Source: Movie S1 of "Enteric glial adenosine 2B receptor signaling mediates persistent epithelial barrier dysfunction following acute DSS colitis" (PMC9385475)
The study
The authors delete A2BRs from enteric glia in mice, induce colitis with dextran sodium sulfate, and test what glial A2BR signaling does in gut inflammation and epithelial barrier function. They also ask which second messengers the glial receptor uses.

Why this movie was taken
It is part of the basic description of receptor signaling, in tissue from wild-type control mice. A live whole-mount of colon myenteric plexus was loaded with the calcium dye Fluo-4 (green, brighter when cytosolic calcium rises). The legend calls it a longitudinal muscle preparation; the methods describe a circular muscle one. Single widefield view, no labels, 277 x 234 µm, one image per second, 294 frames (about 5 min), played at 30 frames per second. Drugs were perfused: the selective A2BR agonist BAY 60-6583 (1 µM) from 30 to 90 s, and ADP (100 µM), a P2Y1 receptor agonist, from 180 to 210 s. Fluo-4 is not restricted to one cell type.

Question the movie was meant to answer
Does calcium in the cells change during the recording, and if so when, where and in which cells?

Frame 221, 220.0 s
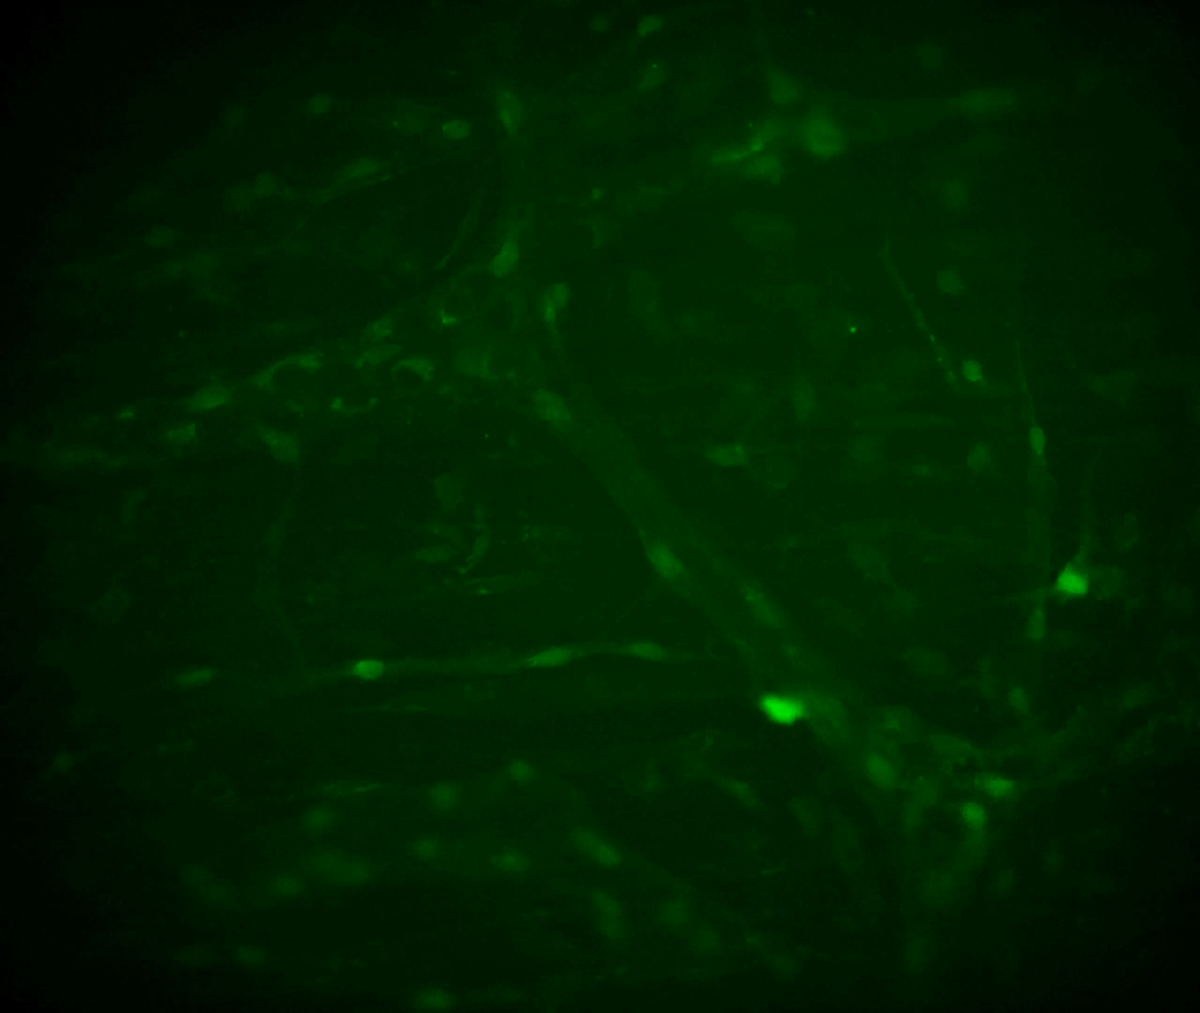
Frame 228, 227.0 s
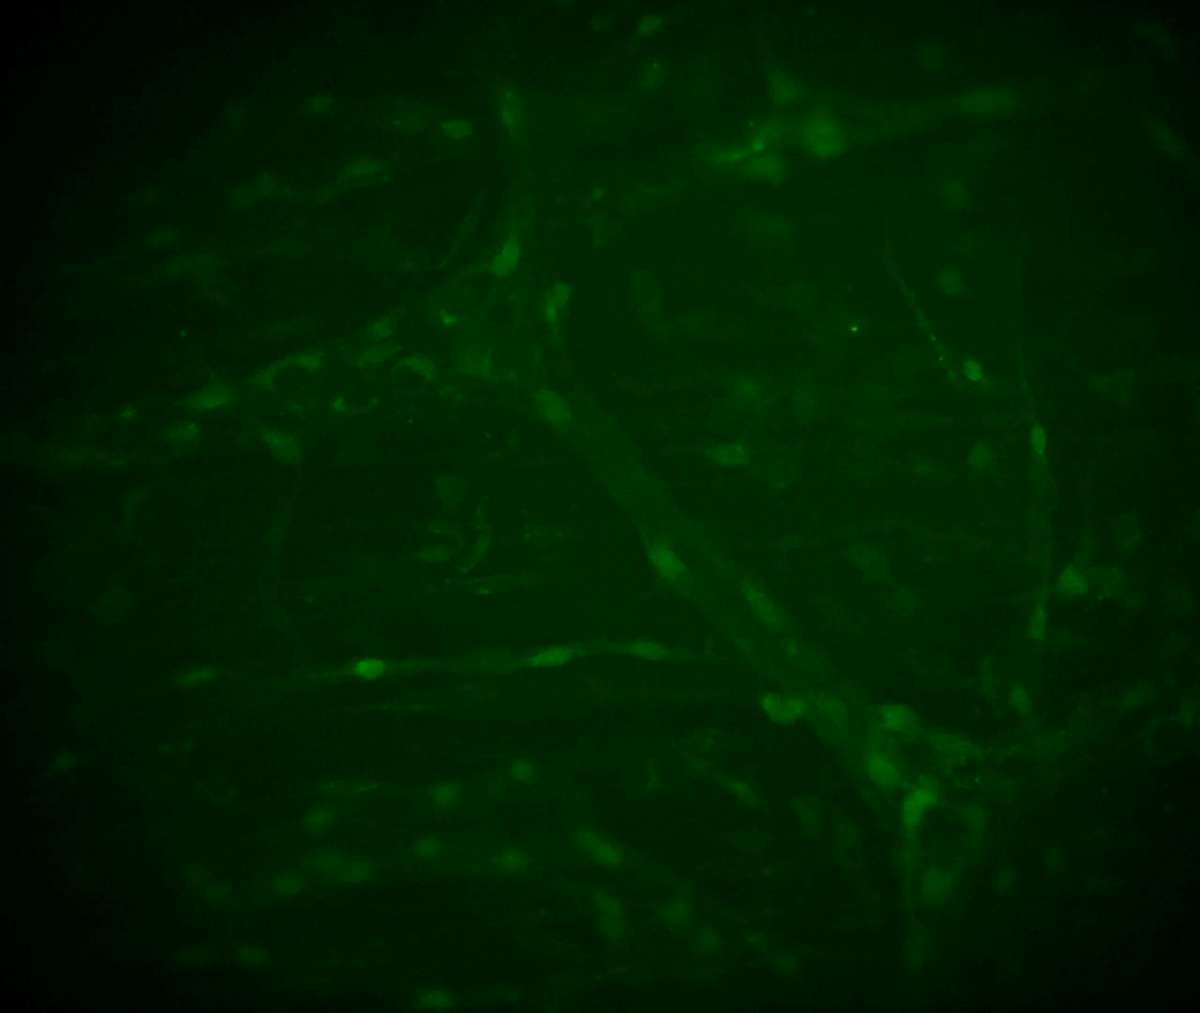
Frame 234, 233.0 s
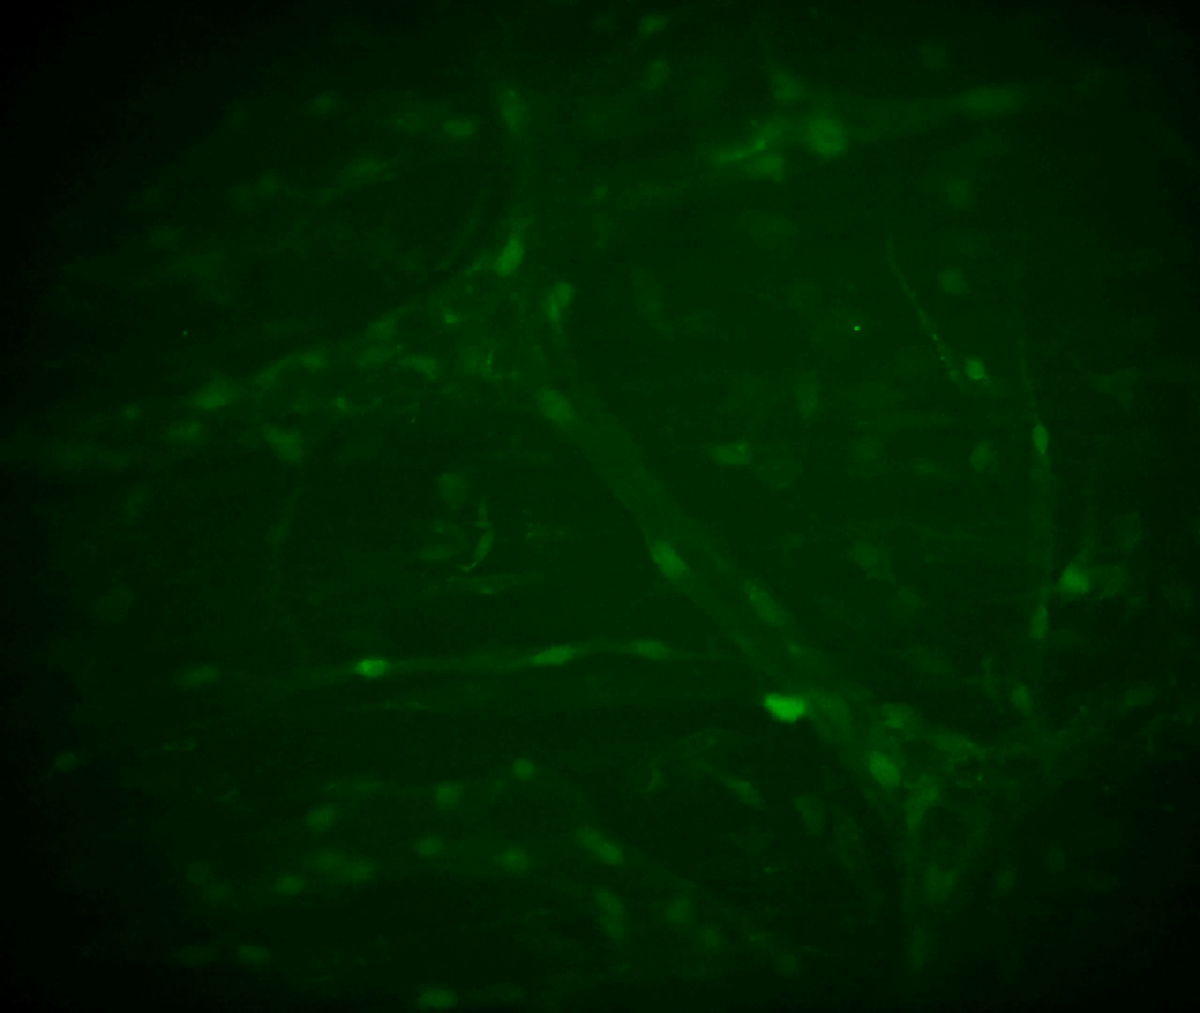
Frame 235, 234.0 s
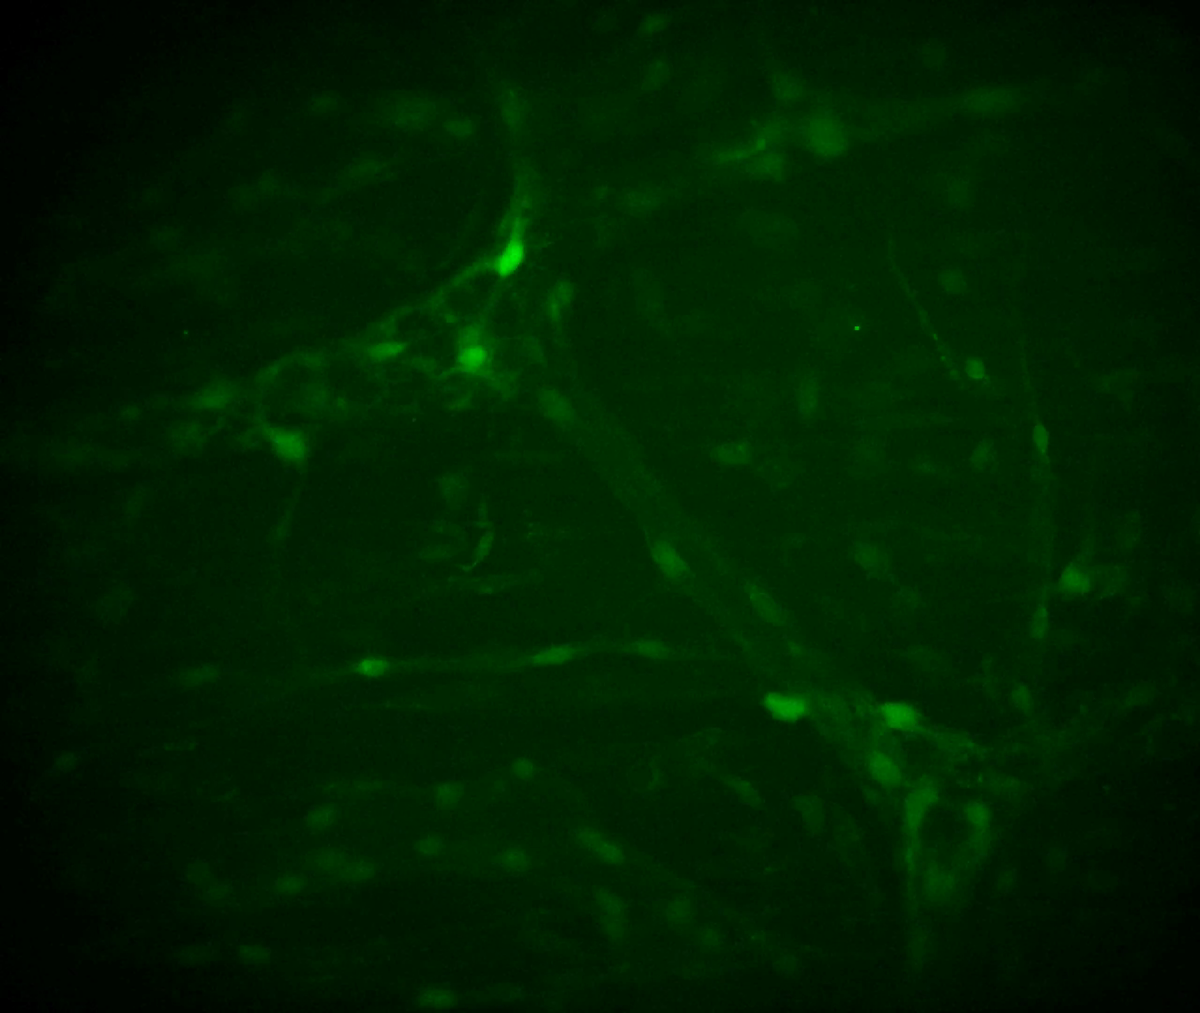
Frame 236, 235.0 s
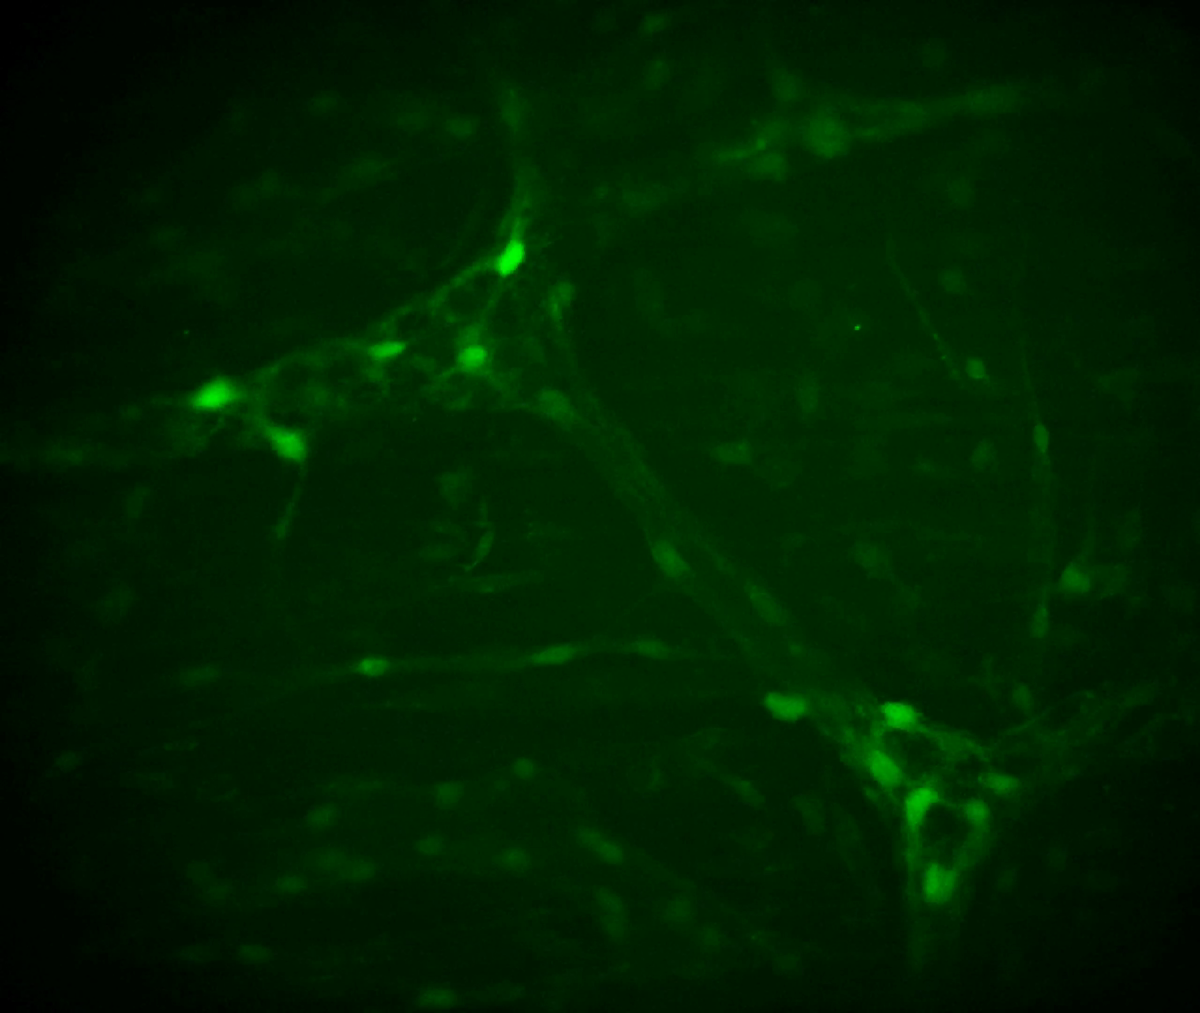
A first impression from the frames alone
Two rounds of calcium release with a common interval of about 12-16 s in cells with no visible link. Seen: the first group rises at about 215-217 s, falls by 227 s and rises again at 231-233 s. Cells of the lower cluster and an isolated muscle-layer body rise at 220-225 s and again at 234-237 s. Each group keeps its place in the order. Knowledge: independent IP3 oscillators usually differ in period from cell to cell. Inference: a shared second trigger is likely, such as a pulse or concentration step in the bath, neuronal discharge, or a regenerative burst of ATP release. A preserved order would also fit one rising drug concentration driving cells of different sensitivity, but that does not easily explain the recovery between rounds.

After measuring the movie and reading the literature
One drug pulse, two calcium rounds in gut
After one listed pulse of ADP over a mouse gut nerve network, 19 of 48 responding sites lit up, went dark, and lit up again 10-17 seconds later, around the time the other 29 lit up for the first time; why there were two rounds was not tested.

The cause could not be tested: there is no other movie, no dye in the perfusate and no blocker. What follows is one recording of unlabelled cells.

ADP did not simply switch these cells on once. In 19 of 48 sites calcium rose at 215-224 s, fell almost to baseline, and rose again 10.5-16.7 s later; the other 29 sites rose only in the second round. The tract-edge cell rose threefold at 215.3 s, fell to +0.09 and rose again at 231.4 s, and the cell by the fine strand did likewise (seen by eye). Removing local background left both rounds in 24 of 24 spots and revealed no hidden first round in 42 of 42. Drift and saturation do not explain it. The first reader's observation therefore stands, although the order is only partly kept.

The interpretation stands in part. The interval, 13.7±2.0 s, beats shuffled pairing (p=0.0001), but it is no tighter than the clock time of the second round (SD 2.05 s). Much of the order comes from the four earliest sites: without them the interval test gives p=0.054. A shared trigger is favoured because silent sites join within the same few seconds and because lit area rises tenfold between 233 and 234 s on both sides of the field. But 7 of 19 recovered sites restart before any silent one, and the medians differ by 1.5 s (p=0.04). The slope of second on first onset, 0.51 (0.33-0.66), fits neither fully private clocks nor one common clock. A shared trigger on top of different sensitivities, at about 60%, is the best reading; repeated release in sensitive cells, at about 30%, remains a serious rival, although only 3 of 24 spots show any third bump.

The shared trigger could be ordinary. Uneven delivery of the ADP bolus would suffice, though the listed valve changes are 30 s apart. An endogenous trigger would be more interesting: tissue motion quickens from about 229 s, before the flash, and two of six muscle-layer bodies restart by 231.5 s. ADP could equally cause both motion and calcium. In this tissue ADP-excited glia recruit neurons within 1-2 s, and neurons can recruit glia; in submucosal plexus a neurally routed glial response takes about 16 s.

The paper's Fig. 1G plots this recording, with a small early hump before the main peak. The passages found do not discuss it. Cultured glia in Fig. S1 show one main peak. What remains new is modest: the same sites fire twice, and the first round is largely confined to one side (18 of 19 sites in the right 38% of the field).

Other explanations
1. Ordinary repeated calcium release in the early, sensitive sites under continuing ADP, while rising dose recruits the rest: about 30%. For: 7 of 19 restart first, onset order partly kept, and A and B have a small third bump at 249 and 253 s. Against: only 3 of 24 two-round spots have any bump at 244-262 s, one of them the spiky M2; slope is well under 1. Can coexist with the best explanation.
2. One rising concentration with different thresholds and no other process: about 5%. Against: near-complete recovery (median trough +0.02, highest +0.13).
3. Motion, focus, scattered light or duplicated frames producing the two rounds: under 2%. Local background removal left 24 of 24 spots double. Two weak spots beside B, (244,542) and (299,514), had round one only in a check and are probably scattered light; scatter may still bias weak sites.
4. Delayed effect of BAY: under 3%. Nothing was detected before 213 s, but there is no movie of ADP alone.

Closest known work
Nearest: PMC8843750 (passages opened): local ADP on mouse colon myenteric plexus activates glia, then neurons 1-2 s later; neurons activated electrically recruit about 82% of neighbouring glia. Same tissue and agonist, and cross-talk could supply a second trigger. What is left as new: 19 of 48 sites re-firing 10-17 s later within a field-wide second round.
PMC5403822 (passages opened): a P2Y1 agonist excites submucosal glia in 2.8 s, a neurally routed agonist in 16.3 s. Similar time scale; different plexus, and two agonists.
PMC12478476 (passages opened): review; neuronal cross-talk shapes glial ADP responses, and P2Y1 signals release ATP through connexin-43. No two-round event in those passages.
PMC4639702 (passages opened): synchronised neuronal bursts in colon motor complexes with glia following; no ADP pulse.
PMC6277884 (passages opened): repeated P2Y1- and pannexin-dependent astrocyte transients in brain slices.
PMC7806270 (passages opened): colon pacemaker cells at about 15 per min, too fast for this gap.
PMC12487589 (passages opened): spontaneous glial activity in colon myenteric plexus.

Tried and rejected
- Strict common interval: rejected, 10.5-16.7 s in 19 sites.
- Purely private clocks (slope 1) and purely common clock (slope 0): both excluded for 19 sites (0.33-0.66); for the 15 later sites slope 0 is not excluded.
- My first claim that silent and recovered sites keep the same time: weakened, p=0.04 and 7 of 19 earlier.
- Planar drug front: round one p=0.43; round two, all responders, R2=0.00, p=0.95. The two-round subset alone does show a rightward delay in round two (R2=0.45, p=0.002), which goes partly against 'no front'.
- Spread from cell A: distance correlates with onset 0.47 (round one) and 0.71 (round two) in two-round spots; not excluded for that subset, but does not explain early left-field sites.
- Saturation, drift, identical frames, scatter: rejected as causes.
- Site M0 at the dim left edge left out as noisy. One paper could not be opened. All ten searches used, so absence from print is only absence from these searches.

